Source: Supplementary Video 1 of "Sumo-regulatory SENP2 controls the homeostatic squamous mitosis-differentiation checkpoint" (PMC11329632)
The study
The authors reduce SENP2, an enzyme that processes SUMO and removes it from other proteins, in human skin keratinocytes and in cell lines, and test what this does to the cell cycle, mitosis and differentiation.

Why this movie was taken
It is an example from the live imaging used to measure how long cells spend in mitosis, timed from when a cell rounds up to when it re-attaches. The cells are hTERT RPE-1 (immortalised human retinal pigment epithelial cells). Left panel (siCT): control siRNA. Right panel (siSP2): siRNA against SENP2. Results in this set were obtained 3 days after transfection. Grey is differential interference contrast (DIC). The red channel is not explained for these cells; it may be a chromatin label (another line in the paper carries H2B-mCherry), but this is unsure. One frame every 10 min, 18 frames, printed clock 00:00 to 02:50 h. Scale bar 10 µm.

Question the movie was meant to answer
Does reducing SENP2 affect the time a cell needs to complete mitosis?

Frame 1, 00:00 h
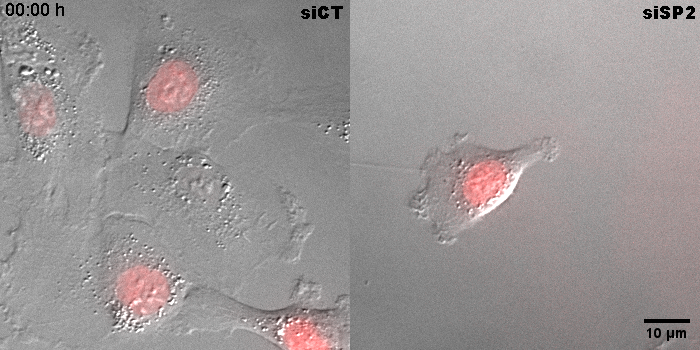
These are RPE-1 epithelial cells, which normally spend most of their cycle flattened on the substrate. To divide, such a cell dismantles its focal adhesions, rounds up under cortical actomyosin tension, breaks down its nuclear envelope and aligns its chromosomes on a spindle. Once the checkpoint is satisfied, it separates them, cleaves and re-spreads. SUMO is attached to and removed from many kinetochore, centromere and chromatin proteins along the way, so losing SENP2, which removes it, could plausibly slow some of these steps. The experiment times rounding to re-attachment.

For now, every cell whose nucleus can be judged is in interphase. The control cells are thin and broadly spread, with smooth-edged intact nuclei surrounded by refractile granules, probably lipid droplets and endolysosomes. The SENP2-depleted cell is also attached and has an intact nucleus, but it is more compact, with ruffled margins and one protrusion. No neighbour is in view, though a fine straight thread already runs from its margin out of the field; it could be a trailing tail, a tether to an unseen cell or a remnant of an earlier division. Its compact shape may reflect low density or motility as much as the knockdown.

The fluorescent label is concentrated in nuclei, varies between cells and is barely detectable in one control cell. This fits a chromatin tag but also a soluble nuclear protein; nuclear envelope breakdown would help distinguish them.

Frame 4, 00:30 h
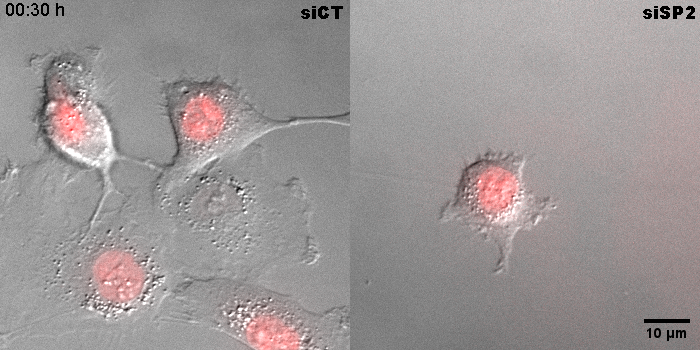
Two control cells have pulled in their spread edges, as cells entering mitosis do when they release adhesions and tighten their cortex. The change is slight at 00:10 and clear by 00:20. By 00:30 the left cell is a thick body held by thin tethers to substrate or neighbour, and the right one trails a long process. The two are at different stages. The left cell's label is compact and bright and has lost its smooth oval border between 00:20 and 00:30, so its chromatin is probably condensed and its envelope may already be breaking down. The right cell's nucleus has narrowed but keeps a smooth border around patchy, coarser chromatin, which fits prophase; some of its brightening could come from the nucleus becoming taller as the cell thickens. No single chromosomes are resolved. The lower-right control cell does the opposite, broadening from a narrow shape.

Beside the left cell's nucleus lies a second, weakly labelled nucleus, visible from 00:10. It has its own granules, and by 00:30 a ruffled margin extends beyond it on the side away from the contracting cell, so it probably belongs to an interphase neighbour lying against that cell.

The SENP2-depleted cell repeatedly extends and withdraws protrusions, ending more compact with its nucleus intact and smooth-edged. This shows motility, but not yet definite mitotic rounding.

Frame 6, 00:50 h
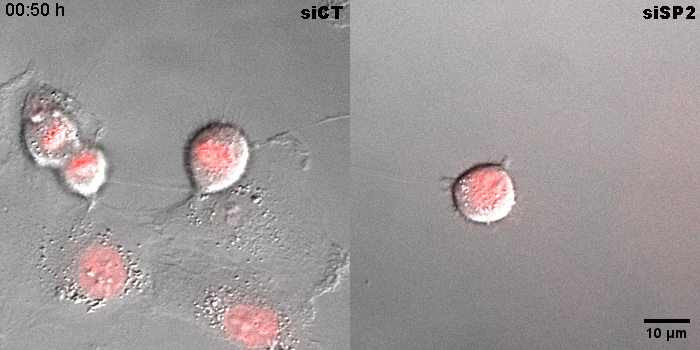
The right control cell and the SENP2-depleted cell have now completed mitotic rounding almost together, which gives the assay a similar starting point in each condition. Both draw in their remaining spread margins through 00:40 and are near-spherical by 00:50, with thin retraction fibres. Their chromatin does not look equally advanced. The control cell's label became ragged at 00:40, before the cell was fully round, and is now an uneven, compact mass off-centre, suggesting condensed chromosomes in prometaphase. The depleted cell's label is still a broad, rounded patch about 8–9 µm across with a fairly even border, so its envelope may not yet have broken down, although bright granules hide some detail. In HeLa cells rounding starts about 6 min before envelope breakdown (PMC3763371), so a fully round cell with a nucleus-like label would be somewhat unusual. One cell per condition cannot show a delay.

The left control cell has divided: its single elongated body at 00:40 is now two lobes joined at a narrow waist, each with a similarly sized, bar-like label mass, and the two bars lie roughly parallel across the division axis. Anaphase and furrowing therefore fell within one 10-min interval, which supports a chromatin tag, although no metaphase plate was resolved. The weakly labelled nucleus of the neighbour remains pressed against the upper daughter.

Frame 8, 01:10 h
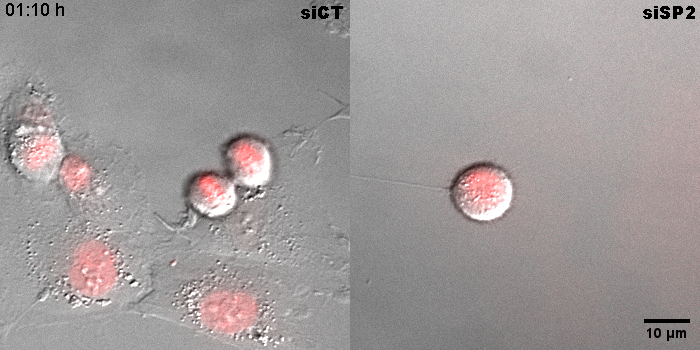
The right control cell has satisfied its spindle checkpoint, segregated its chromosomes and cleaved, within about 20 min of becoming round. At 01:00 its label forms a diagonal band, probably a metaphase plate. By 01:10 two round daughters lie on either side of a furrow at right angles to that band, each with a compact labelled mass. Anaphase and furrowing therefore fell within one 10-min interval, and the label's behaviour strengthens the case for a chromatin tag.

The left pair's division now looks secure: its lower daughter spreads a thin lamella by 01:00 and is flat by 01:10, with a small, rounded nucleus that has probably re-formed its envelope. Its sister is still compact, so re-attachment is asynchronous.

The SENP2-depleted cell stays round and undivided and loses most of its short fibres; the one long thread that remains was there before it rounded. Its label is still a broad rounded patch at 01:00 and only begins to shrink and become uneven by 01:10, with no plate resolved. It could be in late prophase or prometaphase, or less likely at metaphase seen face-on. It now lags behind the control, but this is one cell.

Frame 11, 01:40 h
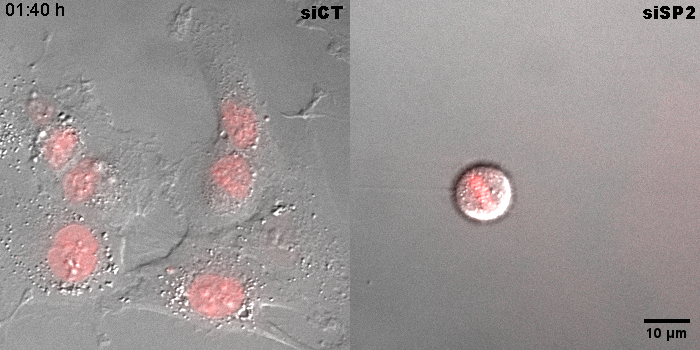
The right control pair has left mitosis and re-attached: its daughters begin spreading at 01:20 while their label is still in compact bars, and are flat by 01:30. Rounding to re-attachment therefore took about 30–40 min. Their nuclei become larger, rounder and paler by 01:40, as expected when chromatin decondenses and re-formed envelopes resume import. The left pair's slower sister also flattens, and the neighbour's weakly labelled nucleus moves away from it.

The SENP2-depleted cell remains round after at least 50 min, so its cortex is still in the mitotic state. Its chromatin now advances: the label gathers into a coarse mass without a nuclear border at 01:20, lengthens by 01:30 and forms an oblique band by 01:40, probably chromosomes reaching a metaphase plate. The control lost its nuclear border at about 00:40 and had a band 20 min later, so alignment here may not be much slower; a long interval between rounding and envelope breakdown could explain part of the lag. Slow congression, perhaps because kinetochore proteins stay over-SUMOylated, also remains possible, and a face-on plate turning edge-on could look similar. No anaphase is visible.

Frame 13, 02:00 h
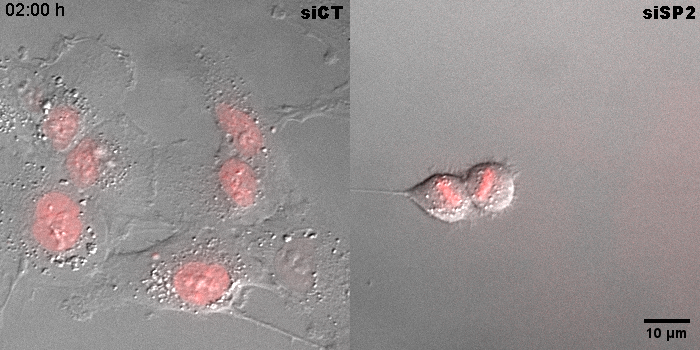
The SENP2-depleted cell has satisfied its checkpoint and divided, so its long rounded phase was a delay rather than a permanent arrest. By 01:50 a deep furrow separates two round daughters, each with a compact label mass, and they lie across the oblique band seen at 01:40. This supports reading that band as a metaphase plate. Anaphase and most of the furrowing fit within one 10-min interval, as in the control. The extra time, about 50–60 min from rounding to division against about 20 min, was therefore spent before anaphase. Counted instead from the apparent loss of the nuclear border, division took roughly 30–40 min here and about 30 min in the control. Much of the delay may thus precede envelope breakdown, but that moment is poorly resolved in the round cell, so slow alignment or checkpoint silencing could still contribute.

By 02:00 the daughters are relaxing their cortex and starting to re-attach: they flatten, bear many fine spikes, and one tapers into the long thread that was present before rounding. Their chromatin is still in dense bars, so nuclear re-formation lags behind spreading. The two masses look similar, with no obvious bridge, though small errors would be missed. The control daughters stay spread in interphase. This is still one depleted cell, without neighbours in view.

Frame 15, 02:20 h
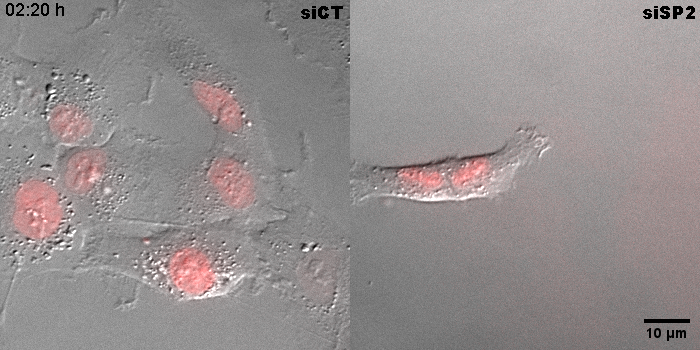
The SENP2-depleted daughters have left mitosis and re-attached. By 02:10 both have flattened and lost most of their spikes, and by 02:20 they extend lamellae in opposite directions, as actin protrusion and new adhesions replace cortical tension. One lamella advances along the long thread that ran from the mother cell before it rounded. Daughters of other epithelial cells respread along retraction fibres, which keep a memory of the mother's footprint (PMC7614879); this older thread probably serves in a similar way, as a surviving attachment that guides spreading. Rounding to re-attachment took about 80 min, against 30–40 min in the right control cell. Re-spreading was not obviously slow, so most of the difference still lies before anaphase.

Their chromatin bars become broader, paler and softer-edged, fitting decondensation in re-forming nuclei, which remain elongated and uneven. The cleft between the daughters has disappeared from the shared outline, leaving only a faint line between the nuclei. They are probably flattened against each other and perhaps still joined by a midbody, but furrow regression into a binucleate cell cannot be excluded.

The right control daughters' nuclei move apart by 02:20, consistent with resumed migration.

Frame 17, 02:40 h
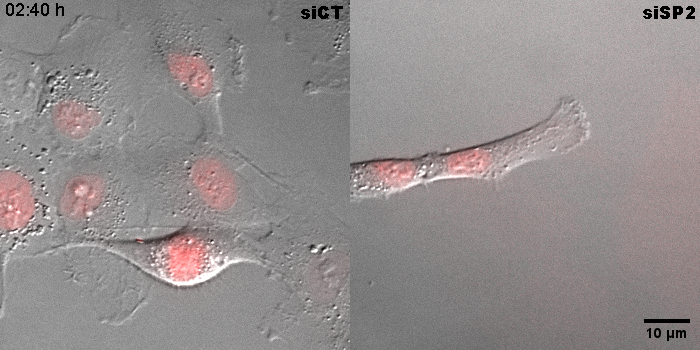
A third control cell, below the two daughter pairs, is probably entering mitosis. It gathers its spread cytoplasm into a thick body by 02:40, with tapering attachments on either side, as cortical tension rises and adhesions are released. Its label contracts into a narrower, coarser mass whose smooth border at 02:20 becomes hard to trace. This could mean chromatin condensation or early envelope breakdown, but the cell is not yet spherical and no chromosomes are resolved, so contraction during migration remains possible.

The SENP2-depleted daughters continue their return to interphase. Their nuclei separate from roughly 10 to 16 µm between centres, become paler and less bar-like, and granule-filled cytoplasm now lies between them. One daughter drives a long, fan-tipped lamella outward, so actin-based spreading works after the delayed division. The separation weakens the case for furrow regression, but without a clear boundary a cytoplasmic link remains possible.

Both control daughter pairs also move farther apart; one upper daughter trails a tail toward its sister, fitting migration.

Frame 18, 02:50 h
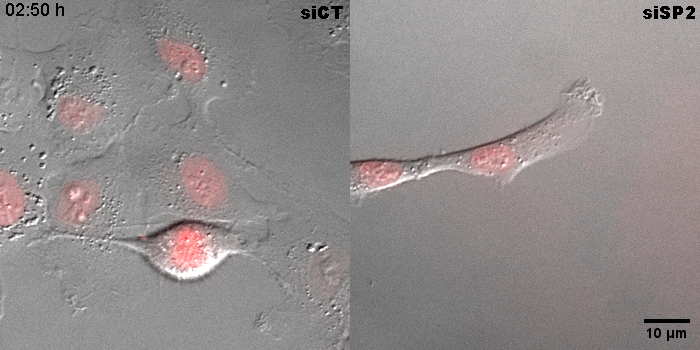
The SENP2-depleted daughters are pulling apart as two migrating cells: their nuclei go from about 16 to 25 µm apart in 10 min, and the cytoplasm between them thins to a narrow neck. Two nuclei moving this far apart, each in its own cell body, make furrow regression unlikely, though the neck could still hold an uncut midbody. The nuclei are now smooth-edged ovals, fitting re-formed envelopes and decondensed chromatin. The leading lamella's fan crumples into ruffles, probably as its tip loses adhesion and folds back.

The third control cell rounds further: its body bulges, its attachments thin and fine fibres fringe its lower edge. Its label is coarse with no sharp border, strengthening the case for late prophase or prometaphase, but the movie ends before its mitosis can be timed.

The depleted cell thus took about 80 min from rounding to re-attachment, against 30–40 min in the control, with the delay mainly before anaphase. This fits SENP2 supporting timely mitosis, but one cell cannot establish it.

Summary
RPE-1 cells divide by releasing adhesions and stiffening their actomyosin cortex into a sphere. They break down the nuclear envelope, align chromosomes and wait until the spindle checkpoint is satisfied before separating them, cleaving and re-spreading. At 00:00 the cells to be compared are attached interphase cells. Two controls contract from about 00:10–00:20. One has divided by 00:50, with one daughter flat by 01:10 and its sister later. The other loses its smooth nuclear border by 00:40, is round at 00:50, has a probable metaphase plate at 01:00, cleaves by 01:10 and is re-attached by 01:30. The SENP2-depleted cell also rounds at 00:50, but its label stays a broad, nucleus-like patch to about 01:00, condenses by 01:20 and forms a band by 01:40. It cleaves by 01:50, re-attaches by about 02:10, and its daughters pull apart by 02:50. A third control is probably entering mitosis then. The label's plate-like and segregating masses support a chromatin tag. Known SUMO targets at kinetochores and centromeres offer a plausible, unseen link.

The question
Partly. The SENP2-depleted cell took longer: about 80 min from rounding (00:50) to re-attachment (02:10), against 30–40 min in the best-timed control (00:50 to 01:20–01:30). At 01:40 the control daughters are flat with re-forming nuclei while the depleted cell is still round, which shows the difference most directly. The first control also divided quickly. The depleted cell did divide, so this is delay, not permanent arrest. Ten-minute sampling leaves about 10 min uncertainty at each end, less than the gap. However, one depleted cell, with no neighbour in view and chosen as an example, cannot show how typical the delay is, or that SENP2 loss caused it.

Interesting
First, the delay falls before anaphase, and perhaps largely before envelope breakdown. The depleted cell was fully round while its label still looked like a nucleus, whereas the timed control lost its nuclear border before it was round. From apparent border loss to division the two are similar, roughly 30–40 and 30 min. SENP2 associates with nuclear pores (PMC5642542), so a late nuclear step is plausible, but slow congression or checkpoint silencing is not excluded. I am confident of the pre-anaphase stage, much less of the envelope timing. Image chromatin, a nuclear import reporter and spindle at 1-min intervals, add an MPS1 inhibitor, and rescue with active or catalytically dead SENP2.

Second, the depleted cell has no neighbours in view, and one daughter spreads along a thin thread that was already there before rounding. Local adhesion may shape mitotic rounding and re-spreading, and could confound timing. The thread's guiding role is probable, its origin unknown, the density effect speculative. Compare both siRNAs at matched density or on micropatterns.

Third, the sisters of the first control re-attach at different times: one is flat by 01:10, while the other, pressed against a weakly labelled interphase neighbour, stays thick until about 01:30–01:40. Contact with the neighbour may hinder its spreading; confidence is low. This matters because re-attachment is the assay's end point. Compare sisters with and without a neighbour, with a membrane marker.

